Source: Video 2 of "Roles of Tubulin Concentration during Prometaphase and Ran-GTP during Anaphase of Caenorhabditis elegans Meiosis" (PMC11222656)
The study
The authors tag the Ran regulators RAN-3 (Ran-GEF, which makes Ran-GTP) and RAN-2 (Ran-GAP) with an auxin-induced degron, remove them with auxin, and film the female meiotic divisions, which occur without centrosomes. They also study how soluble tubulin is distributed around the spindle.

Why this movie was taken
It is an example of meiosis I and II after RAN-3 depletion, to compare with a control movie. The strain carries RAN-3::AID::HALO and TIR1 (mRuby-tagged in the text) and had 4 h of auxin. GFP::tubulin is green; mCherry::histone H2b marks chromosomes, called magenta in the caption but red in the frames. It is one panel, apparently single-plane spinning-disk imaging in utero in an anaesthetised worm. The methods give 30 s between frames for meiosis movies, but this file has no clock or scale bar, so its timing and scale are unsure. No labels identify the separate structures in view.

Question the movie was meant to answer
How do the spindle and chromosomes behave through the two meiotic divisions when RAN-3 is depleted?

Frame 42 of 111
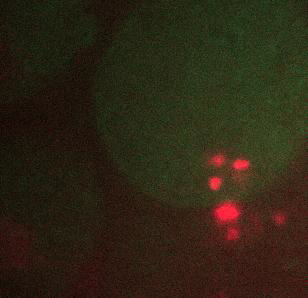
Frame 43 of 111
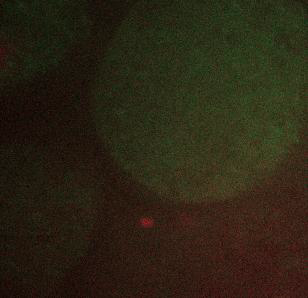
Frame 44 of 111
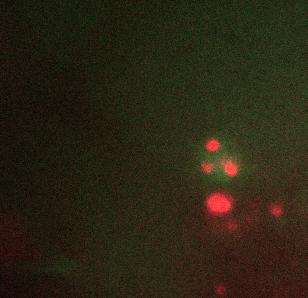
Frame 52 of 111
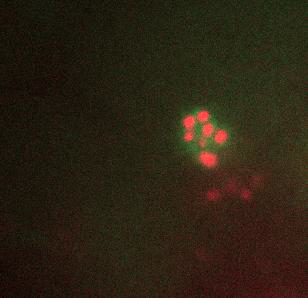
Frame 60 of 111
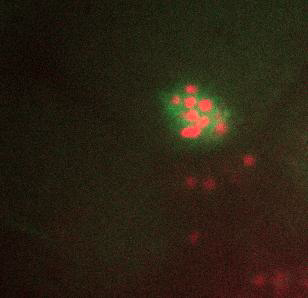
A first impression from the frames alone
The first polar-body chromosomes appear to return to the oocyte and join the meiosis II chromosomes. Seen: the outer set is a large compact mass just beyond the oocyte outline at frame 42 and clearly apart from the retained bodies at frames 44 and 48. It touches the tubulin cloud at frames 51-52 and cannot be told apart from the other chromosomes by frame 60. The small sperm-like nuclei below it stay visible from frame 48 to 54, so it moves relative to a local reference. Inference: the furrow ingressed or bulged without sealing, then opened again. Known: other spindle-defective C. elegans oocytes can release pinched chromosomes back into the cytoplasm. Whether RAN-3 loss is responsible cannot be judged from one oocyte.

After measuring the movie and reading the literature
Discarded egg chromosomes rejoin the second division spindle
In this one worm egg, treated to remove an activator of Ran, the chromosomes being expelled in the first meiotic division rejoin those on the second spindle, which is what the authors' own caption for the movie says.

Tests that could not be run come first. There is no membrane or contractile-ring marker, z-stack or photoconversion, and no second RAN-3-depleted movie. Furrow behaviour and cause are therefore untested here. The claim is about one oocyte (1 of 1).

In C. elegans, one anaphase I set normally leaves in the first polar body and six univalents remain for meiosis II. Here the outgoing set rejoins them. After anaphase I it is a compact mass near or beyond the oocyte outline while the retained set separates into bodies within tubulin. Its vertical offset from a sperm-like nucleus stays between -6 and +1 px over frames 38-48, then becomes -14, -16 and -21 px at frames 49-51. It is segmented with the retained set at frame 52. One peak rule gives 3-5 histone peaks in the tubulin cloud at frames 44-51, 5-7 at 52-59 and 9-12 at 60-67. No large mass is seen outside in the frames viewed from 54 to 78.

Some measurements weaken this. The mass loses about half its red signal over frames 49-51, and the gap to the nearest retained body closes only from 37-40 to 29-34 px, so a focus change may supply part of the apparent motion. Its green rise is no more than that of its surroundings: it enters the cloud but does not visibly gain tubulin. Peak counts fall to 5-8 at most frames 68-73 before returning to 9-10, so they are not chromosome numbers. I still put merging at about 93%, because the later array holds more than six bodies and the outer mass is gone.

V1 ends at anaphase I. V4, without the RAN-3 degron, shows no visible merging, but it is one single-plane movie with a different tubulin probe.

The paper reports this. The Video 2 caption states the merging, and the text counts 5/16 depleted sequences and cites this movie. Fig 2D adds 0/14 without degron and 2/19 after RAN-2 depletion. Counts also speak against RAN-3 as cause: 11/16 were normal and 1/10 no-auxin sequences merged (P = 0.35). The authors answer with unmounted z-stacks: one polar body in 43/55 depleted embryos, two in 29/29 controls. Fig S2 shows pre-meiotic nuclear defects at 4 h auxin, so an indirect route is open.

Release of pinched chromosomes was already known: 3/11 klp-18 oocytes.

Verdict: the observation is real and is the stated point of the movie. The merging is supported; the furrow reopening and RAN-3 causation in this oocyte are not tested. Nothing new remains beyond a weak, focus-confounded detail about when the mass separates.

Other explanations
1) Sealed polar body over or under the spindle in projection, extra peaks being separated chromatids or focus effects: the signal loss at 49-51 and the focus jumps leave room for it; against it, up to 12 peaks and no outer mass in frames viewed from 54 to 78. About 5%.
2) Sperm DNA entering: against, the mass is far larger than the sperm-like nuclei and is followed from anaphase I, though through focus jumps at 28-33. About 1%.
3) Tracking error across a focus jump, so the mass entering is not the outer set: no photoconversion to exclude it. About 1%.
4) Cause: mounting stress or strain background, not RAN-3 loss. Counts on its side: 11/16 depleted sequences were normal, 1/10 same-strain no-auxin sequences also merged, P = 0.35; 0/14 no-degron merged. Against it: the unmounted z-stacks, P = 0.0001. Undecidable for this oocyte.

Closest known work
Nearest: PMC11222656 (source, opened): the same event in the same movie, described and counted; nothing is left as new for the merging itself. Next: PMC7571700 (opened): in klp-18 oocytes, 3 of 11 pinched furrows regressed and released chromosomes back into the cytoplasm; same kind of event, different gene, with the furrow imaged, which this movie lacks. PMC10156168 (opened): PLK-1 inhibition disrupts polar body extrusion; the passages read do not describe return to the spindle. Not opened: PMC10569601, PMC11042349 (preprint of the source).

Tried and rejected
Red flux as a DNA conservation test: rejected, saturation and focus. Rise of green on the mass as evidence that it gains tubulin: rejected by the local-ring control; my first draft overstated this. 'Consecutive frames before any focus change': withdrawn, because the mass already loses signal at frame 49. Control count by the same kind of peak finder in V4: 2-4 peaks in the bright green at most frames 45-54, but 4-7 at frames 10-15. Different magnification, view and tubulin probe, so it is only a rough contrast and no end-on count of six was obtained as a positive control. V1 as a negative control: ends before meiosis II. Membrane closure, photoconversion and z-stack tests: impossible with these files.

